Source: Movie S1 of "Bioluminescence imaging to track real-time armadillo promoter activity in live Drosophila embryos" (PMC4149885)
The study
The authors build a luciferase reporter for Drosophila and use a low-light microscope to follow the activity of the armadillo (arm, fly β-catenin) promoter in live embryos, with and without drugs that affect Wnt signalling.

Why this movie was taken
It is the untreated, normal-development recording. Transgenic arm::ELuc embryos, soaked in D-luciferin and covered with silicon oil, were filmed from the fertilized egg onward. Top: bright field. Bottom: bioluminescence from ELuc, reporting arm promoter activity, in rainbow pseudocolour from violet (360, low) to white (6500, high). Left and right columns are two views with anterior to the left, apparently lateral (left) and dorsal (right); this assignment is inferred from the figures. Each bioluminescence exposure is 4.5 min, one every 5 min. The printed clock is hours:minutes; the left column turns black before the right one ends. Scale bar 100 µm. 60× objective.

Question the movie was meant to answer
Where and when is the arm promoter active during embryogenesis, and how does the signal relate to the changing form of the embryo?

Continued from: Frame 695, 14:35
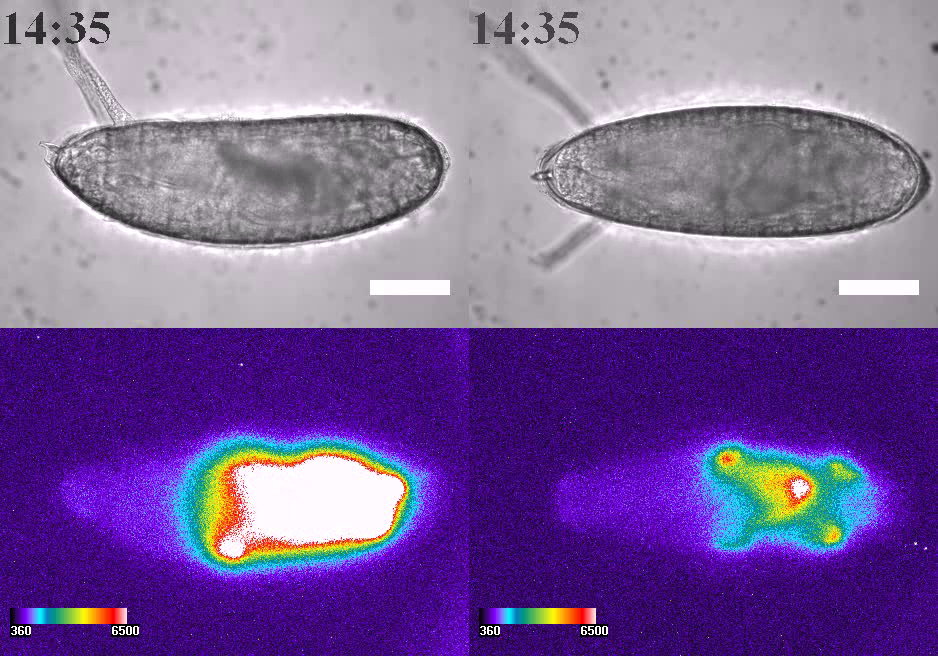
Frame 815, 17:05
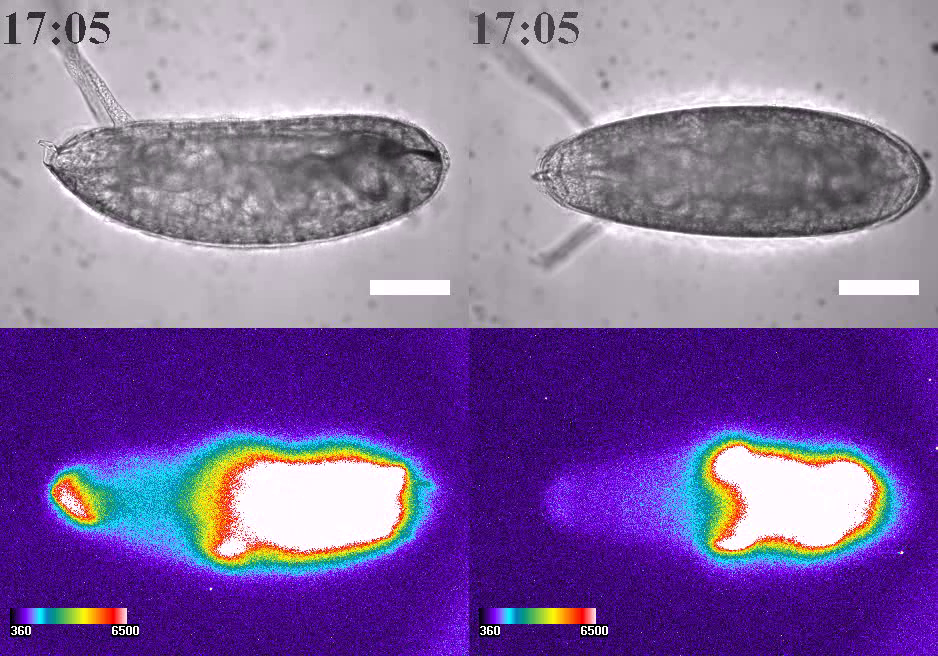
The embryos are maturing toward hatching, probably in stage 17, and the dorsal-view one now repeats the lateral embryo's surge. Its arm::ELuc light rises first in the central gut loop, one front flank and the paired posterior foci, all beyond display range by 15:00. These merge by about 15:50 and then hold a similar outline, though saturation hides further change. Because the two embryos belong to separate runs, the repetition about an hour later favours a developmental trigger, perhaps gut transcription or changed luciferin handling.

In the lateral embryo, dark gut contents shift tailward. A sharp dark spike at the tail, absent at 14:50, is there at 14:55 and looks double in places. It is most likely gas entering the rear ends of the paired tracheal trunks, which in flies happens when the body muscles start contracting before hatching (PMC4736026); waste in the hindgut is a weaker alternative. It appears after that embryo's surge, so air filling is unlikely to have triggered it.

The front of the lateral embryo's gut light shrinks slightly by 16:55. Its anterior tip then brightens about eightfold between 16:55 and 17:05, and the front half follows. Because this is so sudden, better substrate or oxygen access, perhaps through mouth movements or a weakening envelope before hatching, seems likelier than new transcription alone; no hatching is visible.

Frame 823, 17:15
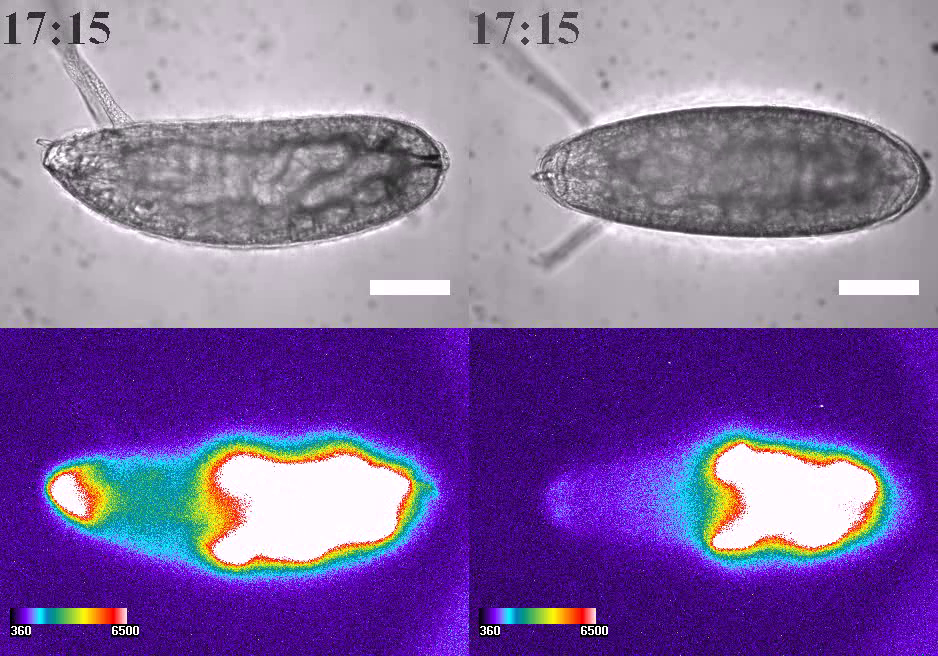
The lateral-view embryo is probably rolling inside its envelope, as late stage 17 larvae with working muscles do before hatching. Its tail spike resolves into two dark prongs by 17:15, as expected of paired posterior spiracles, and long dark bands now run along both sides of the body, as if its back had turned toward the viewer. The front of its saturated arm::ELuc mass also splits into two lobes, resembling the paired flanks of the dorsal-view embryo. A turned gut explains this reshaping more simply than new transcription within five minutes. The bands could be air-filled tracheal trunks or gut contents.

The anterior tip brightens beyond display range by 17:10, then holds, while the tissue behind it brightens moderately. Light rising from the mouth region inward still fits improved luciferin or oxygen access. The dorsal-view embryo shifts slightly inside and its light barely changes, but as a separate run it says nothing about conditions around this animal.

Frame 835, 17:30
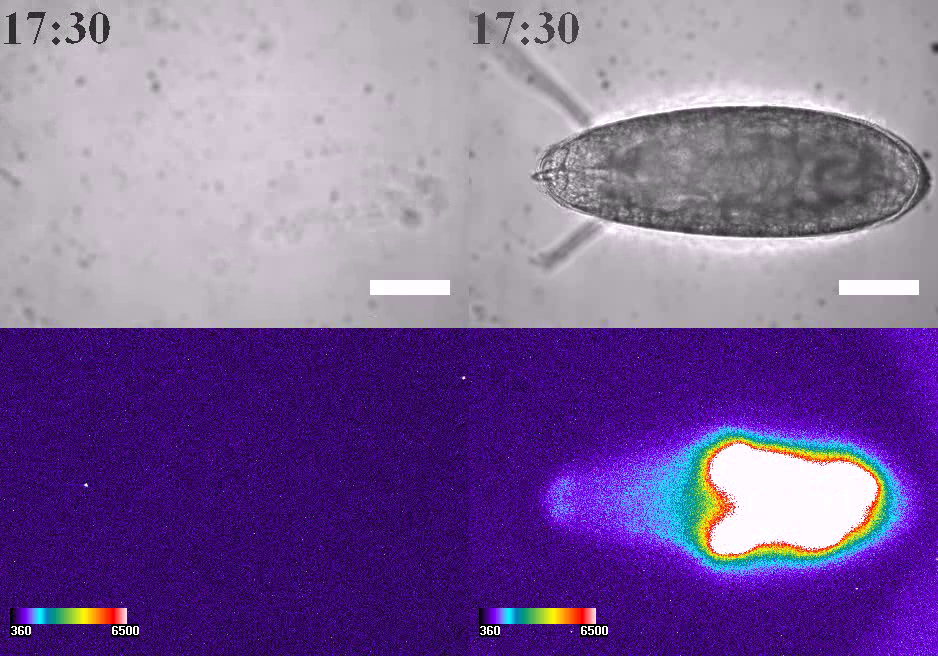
The lateral-view animal hatches, completing embryogenesis as a mobile larva. By 17:20 its front end pushes out through the anterior of the shell, folded and compressed, while the trunk and tail remain inside; by 17:25 it has left the field. In flies generally, vigorous head movements and waves of body-wall contraction rupture the envelope (PMC10713690). The shell and its appendage vanish too, perhaps dragged away by the larva.

The arm::ELuc signal leaves with the body. At 17:20 light spills forward past the shell and the tip appears dimmer; at 17:25 it is smeared and weaker because the larva moved away during the long exposure, not because the promoter switched off. By 17:30 no glow remains, so no light-producing tissue was left behind. Hatching within about 20 minutes of the anterior tip lighting up strengthens the idea that mouth activity or a loosening shell improved substrate or oxygen access.

The dorsal-view embryo remains unhatched. Its dark gut loops shift position, probably through muscle activity, while its saturated gut signal changes little, consistent with its slower development.

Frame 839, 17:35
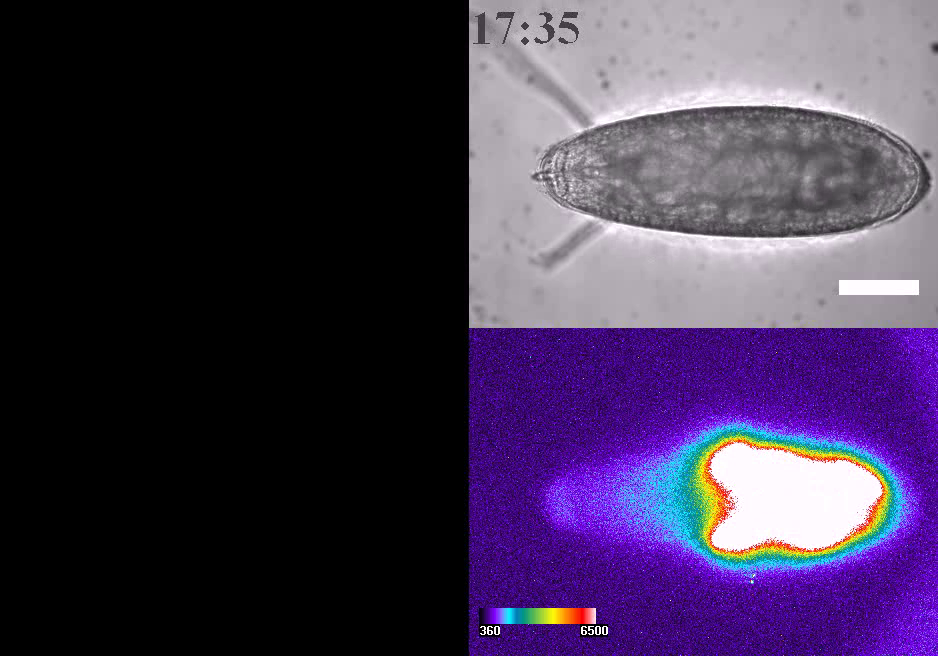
The remaining embryo is still inside its shell in late embryogenesis, probably stage 17, and its body moves more than its reporter output changes. The dark gut contents take up a new arrangement within five minutes: the curved loop near the tail loses its crisp outline and the darker bands farther forward rearrange. Working gut or body-wall muscle, or a slight roll of the animal, would explain this, and single snapshots cannot separate them.

The arm::ELuc light keeps its two front lobes and merged rear mass, with only a marginal rearward shift at its tail edge, as expected if the same enzyme-rich gut tissue is being moved slightly. Saturation would hide any change in output within it. The anterior tip stays faint, with none of the sudden brightening that came before the other animal hatched, which fits an embryo developing more slowly. The lateral recording has ended, so its blank panels say nothing about promoter activity.

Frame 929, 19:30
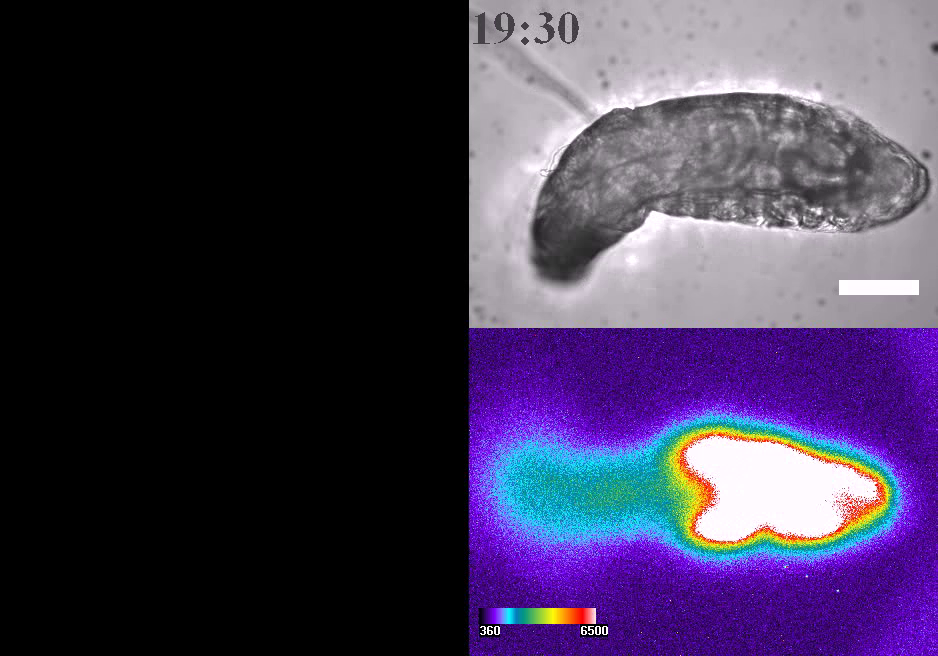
The second animal is now hatching, and its anterior tip lit up first, just as in the other one. Its gut contents keep rearranging inside the shell, as expected with working muscle, and it is still enclosed at 19:20. Its head is out by 19:25, and by 19:30 the front end bends sharply to one side, while the trunk and tail remain in a wrinkled shell. The arm::ELuc light from the front then points straight ahead and is diffuse, unlike the bent body, so the larva probably swept its head about during the long exposure.

The saturated gut signal shrinks from about 18:45 to 19:15, at its front lobes and near the tail, to less than half its area. At 19:15, before any emergence, the anterior tip jumps more than sixfold within five minutes and nears the top of the display by 19:20. The tissue behind it and then the front gut lobes brighten by 19:25–19:30, though the tail-side gap persists. Light returning from the mouth end inward, ten minutes before the head emerges, fits oxygen or luciferin entering as the envelope loosens or the mouth starts working, perhaps after depletion inside the shell, better than renewed transcription. In other work, vigorous head movements and full peristalsis rupture the envelope at this point (PMC10713690).

This animal hatches about two hours after the other although both gastrulated within minutes of each other, so it developed more slowly.

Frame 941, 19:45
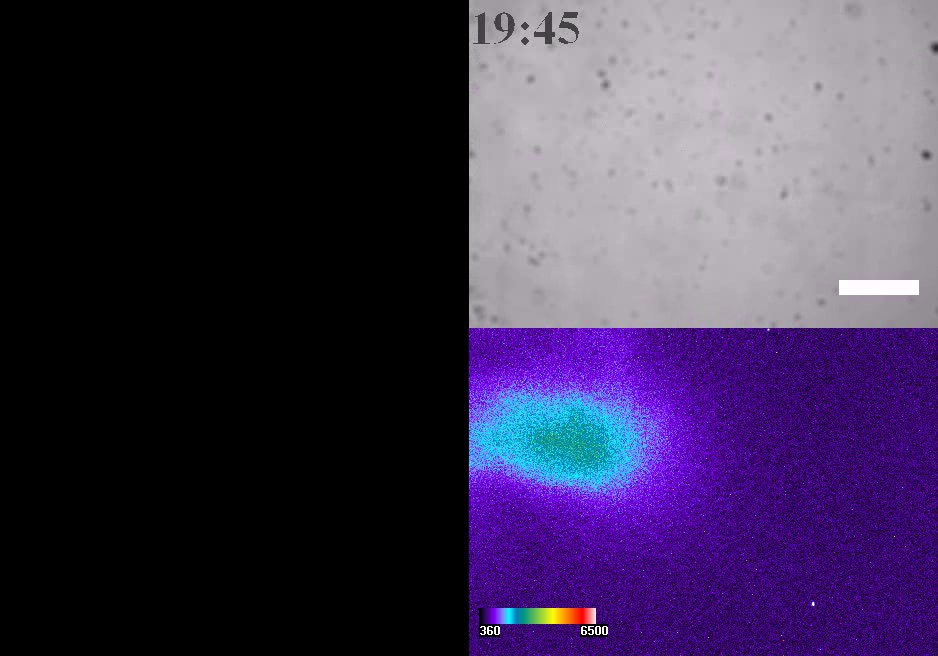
The second animal finishes embryogenesis as a crawling larva and leaves the field. By 19:35 its front end has already passed out of view, and its stretched body shows fine transverse folds and a dark lengthwise line, possibly a trachea, while its tail end is dark and out of focus. Only a piece of body remains at the edge at 19:40, and none at 19:45. In flies generally, segmental waves of body-wall muscle drive this crawling. No shell is left behind; a short stub on the body at 19:35 may be a dorsal appendage, so the larva probably dragged its shell along, as the first may have done.

The arm::ELuc light blurs into an oval, then an oblique streak, then a faint glow with no body in the snapshot. Each long exposure averages a moving larva, so this fading reflects time spent in view and in focus, not promoter shut-off. The vacated medium falls to background, so the light comes from the animal; leaked ELuc would lack cellular ATP and be dark, so it cannot be ruled out. Whether emergence improved oxygen or luciferin supply cannot be tested further.

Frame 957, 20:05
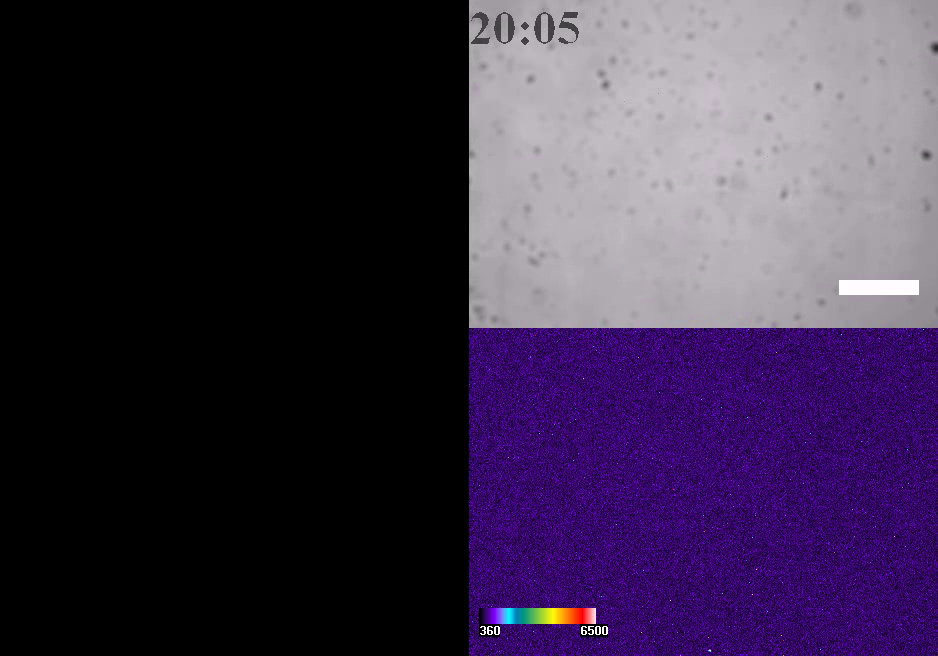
The second larva has gone and does not return between 19:50 and 20:05, so there is no tissue left here to report arm promoter activity. Its last arm::ELuc glow, still reaching the anterior-side edge at 19:45, is completely gone by 19:50. A loss that abrupt fits a light-emitting animal crawling out of range, probably having spent part of the previous exposure in view even though the snapshot missed it. It says nothing about the promoter shutting off.

The medium then stays uniformly at background, with only isolated bright specks that do not persist, probably cosmic-ray hits or detector noise. No glowing tissue, shell or trail remains, so the earlier patterned light came from the living animals and not from luciferin breaking down in the medium.

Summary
Two fly embryos, almost certainly filmed in separate runs, developed from yolky eggs into crawling larvae while arm::ELuc light reported enzyme accumulated from arm promoter activity, limited by luciferin, ATP and oxygen. They gastrulated within minutes of each other on the clock, but one then fell steadily behind: about 40 minutes at midgut lobing, over an hour at the late gut surge and two hours at hatching. Both stayed dark until about 01:20, then lit up as cellularization made an epithelium, the tissue whose junctions need Armadillo. Light rose through gastrulation, peaked at 02:45–02:50 during germ-band extension, and fell so fast that the trunk was at background by about 03:25. It returned in the head from 04:20. In the lateral-view embryo a focus left the anterior tip at about 06:00 and reached the yolk's front edge by 08:30, probably anterior midgut moving rearward. From then the strongest light followed gut-associated tissue as the midgut enclosed its yolk, was divided into chambers (10:00–11:30) and coiled. The animals began to move at about 12:05 and 12:35. Gut light then surged beyond the display range, by 14:35 in one embryo and 15:00 in the other. Each anterior tip lit up shortly before hatching, at 17:00 and 19:15. The heads were out by 17:20 and 19:25, and the larvae carried their light away, so the final darkness is not promoter shut-off.

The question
Partly. The movie shows clearly when and roughly where arm::ELuc emits light: nothing detectable at 00:00, epithelium-wide light by 02:00, a residual head signal at 03:05, and gut-associated tissue with posterior foci at 09:30, which merge into the saturated mass still seen at 17:30. Signal and form change together, with light appearing at cellularization and later outlining the developing gut. Promoter activity itself is less certain. Enzyme lags transcription, its lifetime is unknown, yolk absorbs light, and several changes are too fast for promoter activity alone. In Movie S3 of the same study, whose treatment is not known here, an egg without a cell layer glows from 00:00, brightest at the front, and the glow spreads rearward; if it carries the same reporter, enzyme can be present very early and luciferin entry can set the light. Saturation hides late patterns, organs are unmarked, and one embryo per view shows little about reproducibility.

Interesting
First, trunk light fell three- to fourfold in ten minutes during germ-band extension (02:55–03:05) in both runs, each five-minute loss proportionally larger than the last. Decay of a stable enzyme after transcription stops would not speed up, and untagged firefly luciferase lasts for hours at 25 °C in a fungus (PMC3877077). Since the runs were separate, a shared disturbance is unlikely; a shortage of oxygen, ATP or luciferin tied to stage or to time since loading fits better, with moderate confidence. In Movie S2 an embryo also lit up at cellularization and went dark as it gastrulated. A constitutive ELuc control and arm or ELuc transcript counts would separate the causes.

Second, discrete posterior foci, paired in the dorsal view, persisted from about 09:00 until the surge. They could be Malpighian tubules, gonads or hindgut. I am confident they exist but not of their identity; ELuc staining with Cut (tubules) or Vasa (germ cells) would test this.

Third, in both animals the gut light dipped, the anterior tip then brightened several-fold within five minutes, and the head emerged 10–20 minutes later; the Movie S2 animal shows the same tip brightening about 15 minutes before its head is out. Oxygen or luciferin entering as the mouth starts working or the envelope loosens seems likely, with fairly high confidence that it is supply rather than transcription. Constitutive ELuc, oxygen sensing, dechorionated embryos or luciferin injection would test it.

